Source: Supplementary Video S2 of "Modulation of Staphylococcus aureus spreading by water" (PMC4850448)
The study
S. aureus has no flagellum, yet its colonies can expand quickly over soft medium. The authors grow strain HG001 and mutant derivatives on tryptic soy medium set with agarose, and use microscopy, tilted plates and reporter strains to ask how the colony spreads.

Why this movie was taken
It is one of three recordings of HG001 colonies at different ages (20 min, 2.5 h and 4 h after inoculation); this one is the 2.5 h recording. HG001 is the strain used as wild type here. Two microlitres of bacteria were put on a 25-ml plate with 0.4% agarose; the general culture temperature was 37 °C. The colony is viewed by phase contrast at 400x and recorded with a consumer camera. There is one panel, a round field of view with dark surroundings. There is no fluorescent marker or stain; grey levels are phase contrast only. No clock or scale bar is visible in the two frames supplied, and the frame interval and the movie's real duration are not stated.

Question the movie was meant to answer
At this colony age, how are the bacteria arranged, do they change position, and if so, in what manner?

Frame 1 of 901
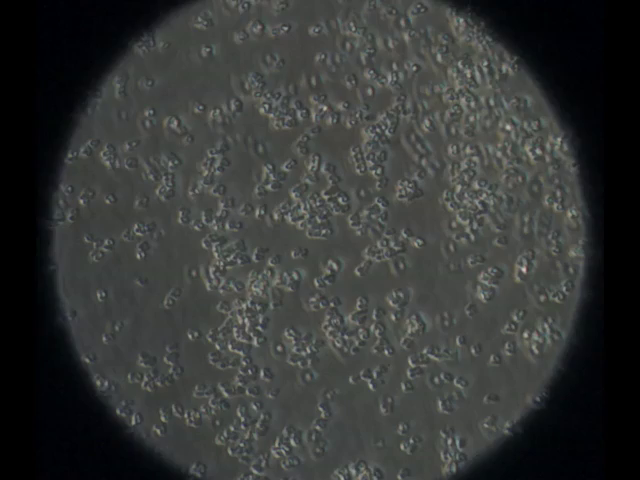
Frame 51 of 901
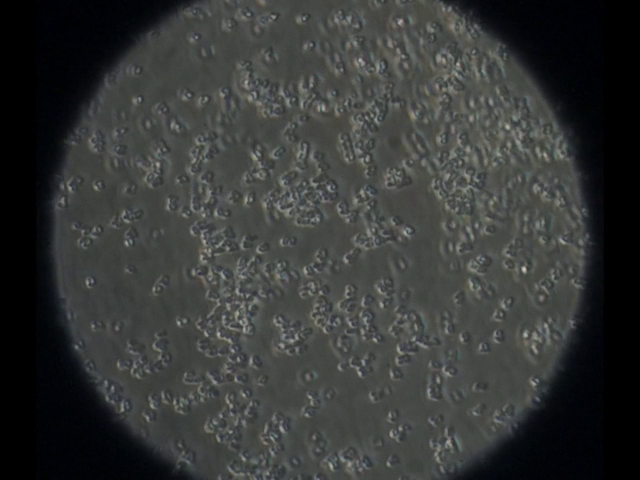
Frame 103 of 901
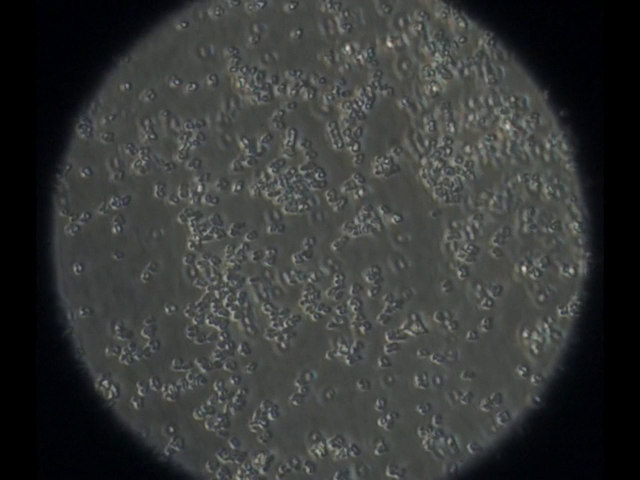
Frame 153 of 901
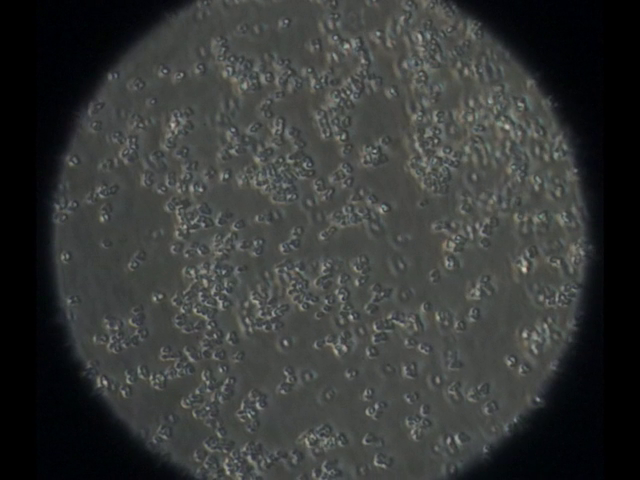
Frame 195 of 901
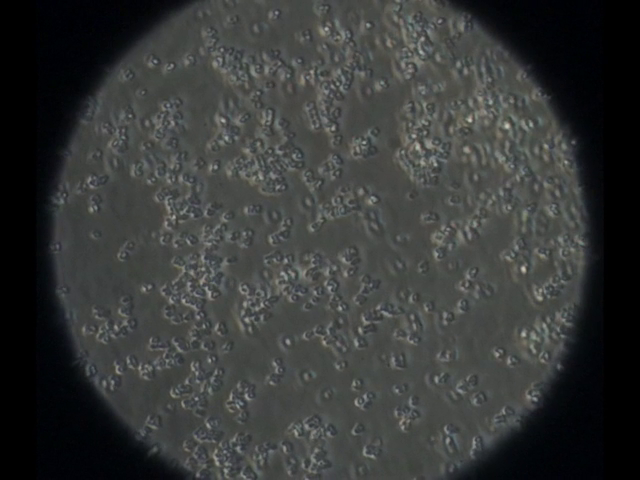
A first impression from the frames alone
Which layer sits on the agarose is unresolved: the sharp sheet could be the agarose-bound one on a drifting support. Frames: the sharp layer has nearly constant spacing, little jitter and fixed cell orientations. Cells resting on a solid that is itself moving would look like this. The blurred layer is almost fixed relative to the optics and shares one oblique stretch. Inference: the blurred bodies could be cells on another surface held with the microscope, such as a coverslip, lid or the objective front. Their slow common creep excludes rigidly fixed optical dust but not a slowly drifting nearby surface. The heading difference between sides could come partly from slight plate rotation; the reported shear argues against pure rotation but needs a full strain analysis. If this reading is right, the movie is not evidence of liquid transport.

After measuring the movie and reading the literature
Sliding bacterial sheet is not plate drift
In one recording of a 2.5-hour-old Staphylococcus aureus colony, the sharp sheet of cells sliding past blurred, nearly stationary cells slowly shears as it moves, so it is not simply a set of cells resting on a rigidly drifting plate; which layer is higher cannot be told from the movie.

The first reader asked whether the sharp, sliding cells might sit on agarose that drifts, while the blurred cells sit on something held with the microscope. The movie would then say nothing about liquid. First, the limits: a focus stack, beads in the gel or a stage move would settle this, and none exists for this recording. Depth order and the cause of motion are untested here.

The two populations are real. The sharp sheet moves at about 0.30 px/frame up and left, and its upward part halves during the movie. All 47 matched blurred bodies creep together at about 2.7% of that speed. Sharp cells wander little relative to neighbours at long lag, close to the tracking floor, though at short lag they exceed it.

The sheet is not rigid. Its left side climbs faster than its right while sideways speed is uniform. In 4 of 4 overlapping windows of 73-103 tracks, shear is 0.020-0.030, bootstrap error 0.002-0.003, and an affine map fits better than a rigid one. The same tracker finds none in synthetic rigid motion over the real blurred background and recovers imposed shear. This meets the first reader's own refuting condition. Even the affine map leaves 1.6-2.1 px unexplained, against 0.39 px in the synthetic, so the sheet is not tightly locked either.

Both layers also shake together (x 0.89, y 0.67), and the field edge shows little of it. This favours one shared carrier, the plate, but does not prove it: shake between specimen and eyepiece would act alike, and the 20-min movie has no such shake.

The paper states that moving cells are on top and stationary ones stuck to the plate. Its bead-marked confocal stacks show cells lifting off the medium from 1 h (Fig. 5), and tilted colonies leak liquid by 3 h (Fig. 3). Methods name a Zeiss Axioskop and no coverslip for these recordings, leaving little room for a surface fixed to the optics. A creeping gel is not excluded by shear, but about 250 px of travel past stationary cells makes it unlikely.

The authors' account therefore stands as most likely, with one correction for this movie: cells move at nearly, not exactly, the same velocity. Transport of S. aureus on 'a wave of fluid' is already in print (PMC4683532); only the measured shear is left as new. It was found in one movie. The 4-h movie shows little strain but travels too little to test it. Whether the sheet is a cohesive film is open and unlikely to be settled from these files.

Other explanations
1. Sharp cells on agarose of a drifting plate, blurred cells on a surface held with the microscope (first reader). For: low neighbour-relative motion at long lag; the blurred layer stays nearly with the optics. Against: shear in 4 of 4 windows; shared shake; Methods name a Zeiss Axioskop (an upright stand, established knowledge) and no coverslip for this recording, so no optics-held surface is expected near focus (inference). About 5%.
2. Plate rotation alone. For: rotation term 0.025-0.039. Against: rigid rotation needs vx to change from top to bottom; it does not; shear is 0.6-1.1 times the rotation term. About 1%.
3. Lens distortion mimicking shear. Against: S1 scale numbers are near-evenly spaced by eye (ticks); a magnification gradient would change vx too; S1 shear null, but S1 cells hardly move so that null tests the tracker more than the optics. S2 has no scale. About 2%.
4. Agarose creeping or swelling under the sharp cells, giving non-rigid motion. For: soft gel can deform, and shear does not exclude it. Against: about 250 px of travel past stationary cells close enough in focus to be seen. About 4%.
5. Cohesive surface film, a variant of the best explanation. For: low long-lag relative motion. Against: affine residual 1.6-2.1 px against 0.39 px for a rigid synthetic, and excess short-lag motion. Not separable from clumps in viscous liquid.

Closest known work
PMC4850448 (opened, source): same two layers, same reading; no measurement of shear or shared shake in what I read.
PMC4683532 (opened, passages; nearest independent result): S. aureus after 5 h, all cells in view moving the same way 'on a wave of fluid'. Same passive one-direction transport; differs in strain, age and medium; no two-layer analysis in the passages read. Left as new: only the measured shear of the sheet in one movie.
PMC4613199 (opened, passages): bead velocity and vorticity maps at the upper surface of B. subtilis swarms; a flagellated swarm, with vortices.
PMC5736630 (search excerpt only): P. aeruginosa elastic films at a hexadecane-water interface; relevant to the film variant.
PMC5501909, PMC7026375 (search excerpts only): passive staphylococcal sliding; colony water.

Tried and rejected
Left-right aperture edges were too noisy (correlation -0.13); replaced by a ring estimator with an injected-shift control. A jitter run failed on a library argument; a first jitter estimate, less well isolated, gave x 0.87, y 0.51. A relative-motion run gave no output and was rewritten. Synthetic control in a check lacked the blurred layer; repeated with it. Intermediate speeds as a flow-depth profile: no third peak, uninformative. The synthetic shake control tested only the sheet shaking, not the blurred layer alone. Lag controls for the shake were -0.32, 0.03, -0.006; the first is negative, as detrending can give. No real-unit speeds: interval and S2 scale are unknown.

